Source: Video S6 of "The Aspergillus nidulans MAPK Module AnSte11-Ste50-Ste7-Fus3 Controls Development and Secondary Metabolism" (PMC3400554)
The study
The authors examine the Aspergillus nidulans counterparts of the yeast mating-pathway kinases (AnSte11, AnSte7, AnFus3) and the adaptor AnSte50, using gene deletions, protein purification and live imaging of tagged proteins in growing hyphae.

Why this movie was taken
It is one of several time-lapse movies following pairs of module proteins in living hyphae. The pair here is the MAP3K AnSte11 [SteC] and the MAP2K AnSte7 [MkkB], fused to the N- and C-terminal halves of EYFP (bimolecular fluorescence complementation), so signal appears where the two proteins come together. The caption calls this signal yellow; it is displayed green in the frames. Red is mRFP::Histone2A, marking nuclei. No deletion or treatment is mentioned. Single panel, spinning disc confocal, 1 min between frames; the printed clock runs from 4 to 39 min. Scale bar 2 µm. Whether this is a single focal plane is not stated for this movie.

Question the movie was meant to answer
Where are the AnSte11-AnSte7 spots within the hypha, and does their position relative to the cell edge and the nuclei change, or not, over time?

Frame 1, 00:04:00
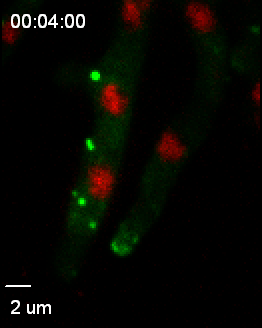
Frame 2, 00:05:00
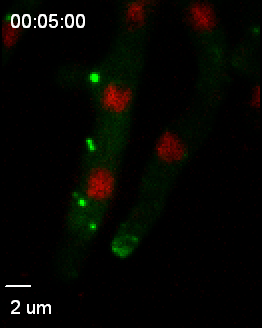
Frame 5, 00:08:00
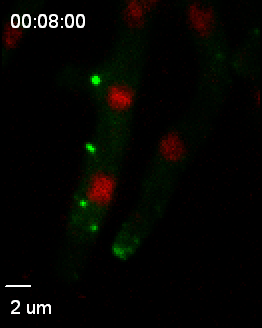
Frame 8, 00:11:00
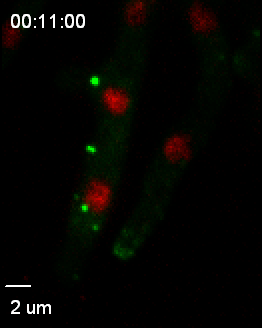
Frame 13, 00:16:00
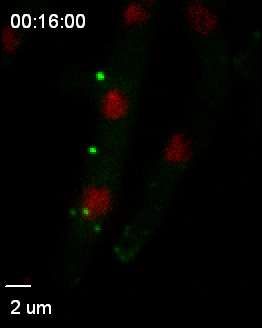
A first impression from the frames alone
A two-lobed assembly turns in place for about 12 min, then separates into a stationary and a departing half. The frames show an elongated, partly two-lobed body. It lies near the hyphal axis at 4 min, tilts across it by 8 to 11 min, turns again and becomes compact at 16 min. At 17 min it is replaced by two much dimmer spots, which separate over the next 3 min. One keeps the station and the other leaves. Inference: two particles tethered to each other and to one site, with one tether released, as for paired vesicles or a dividing endosome or condensate. A scaffolded kinase complex need not behave this way. The drop in brightness at separation also needs explaining, though an end-on view at 16 min and display saturation could contribute.

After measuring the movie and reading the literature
A double kinase spot parts; one half leaves
In one hypha of one movie, a bright double spot marking two signalling kinases stays near the cell edge for about 12 minutes, then resolves into two spots, one of which remains nearby while the other slides along the edge towards a nucleus.

This is one event in one hypha, with no clear repeat in five other movies. The tests that would settle its cause (volume imaging, an organelle or cortical marker, a control BiFC pair) cannot be run on these files.

What is seen is solid. On the flank between two nuclei, an AnSte11-AnSte7 spot is double in all of the first 12 frames: two lobes fit 1.7 to 4.5 times better than one, against at most 1.3 times for three neighbours under the same fit. Spacing is 0.24-0.49 µm, near the resolution limit. The long axis swings from about 70 degrees to under 30 and back to 58, while the body drifts about half a micrometre. It is compact in frame 13. In frame 14 there are two round spots. One stays. The other follows the outer edge of the cytoplasm and is lost at the nuclear top by frame 18, leaving a faint one-frame patch.

What ties the lobes together, if anything, is untested. Their steps are uncorrelated, but simulation shows that this test would often miss a real link. Unlinked spots with the measured relative steps would stay this close for the whole period in about a third of simulated runs, so long proximity proves nothing either. Against independence, they parted abruptly after 12 quiet minutes, and the simulation ignores how seldom two spots meet. I favour two neighbouring spots (about 55%) over a linked pair (about 25%) or a dividing body (about 12%).

The dimming is real: summed signal falls to 0.57 while references stay at 0.82-0.98. Yet two of those references, undivided, dip to about 0.6 at other times, as movement through one focal plane would give. Single planes are stated for several sister movies, not for this one. Saturation hides earlier brightness, so it cannot create the drop.

In the other movies, S3 shows two unequal spots side by side at a nucleus for one frame and S4 one elongated frame; both are ambiguous.

The source paper prints the event. Fig S7D arrows follow the double body, then the departing spot, as movement from membrane to nuclear envelope. The passages read do not mention the doublet or the partner left behind, and its arrow at 21 and 30 min points at a nucleus without a clear spot. Figs 7, 8, 9 and S6 do not show it. Neurospora papers describe motile and cycling puncta of the same cascade, and Woronin bodies part from peroxisomes with one partner tethered. What remains is a small addition: in this event the traced spot left a partner behind and travelled along the edge. Counting doublets in fast volume movies would show whether it matters.

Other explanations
(1) Linked pair on one cortical site, one link released (about 25%). For: 13 frames together, coherent swing of the axis, one product stays, abrupt parting. Against: no correlated lobe motion (low-power test), relative steps similar to an unlinked pair. (2) Division of one organelle or condensate (about 12%). For: compact just before parting; products similar in signal (about 2,200 and 1,850 at frames 15-16). Against: two-lobed from frame 1 and no necking seen at 1 min intervals. (3) Three or more particles, one lost at the split (about 5%). For: summed signal 0.57. Against: equal dips in unsplit spots. (4) Artefact of drift, blur or display (about 3%). Against: drift at most 0.1 px; neighbours rounder under the same fit.

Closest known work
Nearest: PMC3400554 (source, passages and figures opened): Fig S7D pictures this event as membrane-to-nucleus movement; what is left as new is that the start was a double spot, the partner stayed, and the mover went along the edge. PMC9882315 (passages opened): A. nidulans Woronin bodies separate from peroxisomes at septa with one partner tethered; same form of event, different bodies and place. PMC4239118 (passages opened): Neurospora HAM-5/MAK-2 motile puncta, including at tips, septa and nuclear envelopes; no pair parting in passages read. PMC4238974 (passages opened): same cascade assembles and disassembles in puncta over about 8 min; gain and loss, not parting. PMC6224500 (passages opened): A. nidulans HamE-SteC BiFC at the same sites, shown as localisation. PMC7659723 (abstract only): yeast peroxisomes retained at the cortex by a tether. PMC3372476 (abstract only): BiFC puncta on the ER.

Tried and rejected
Stage drift: at most 0.1 px, rejected. General bleaching as the whole cause of the drop: references 0.82-0.98 against 0.57, rejected. Saturation inflating the drop: clipping lowers the earlier values, rejected. The drop as proof of lost material: unsplit spots reach 0.58-0.61, rejected. Lack of lobe co-motion as strong evidence against a tether: simulation shows too little power, downgraded. Long proximity as evidence for a tether: unlinked motion does this in 29-37% of runs, rejected as proof. S4 frame 13 as a repeat: no matching partner, blur not excluded. First fits with a capped width were repeated. One reference track failed in a check and was not used. Literature searches for splitting MAPK puncta found none.

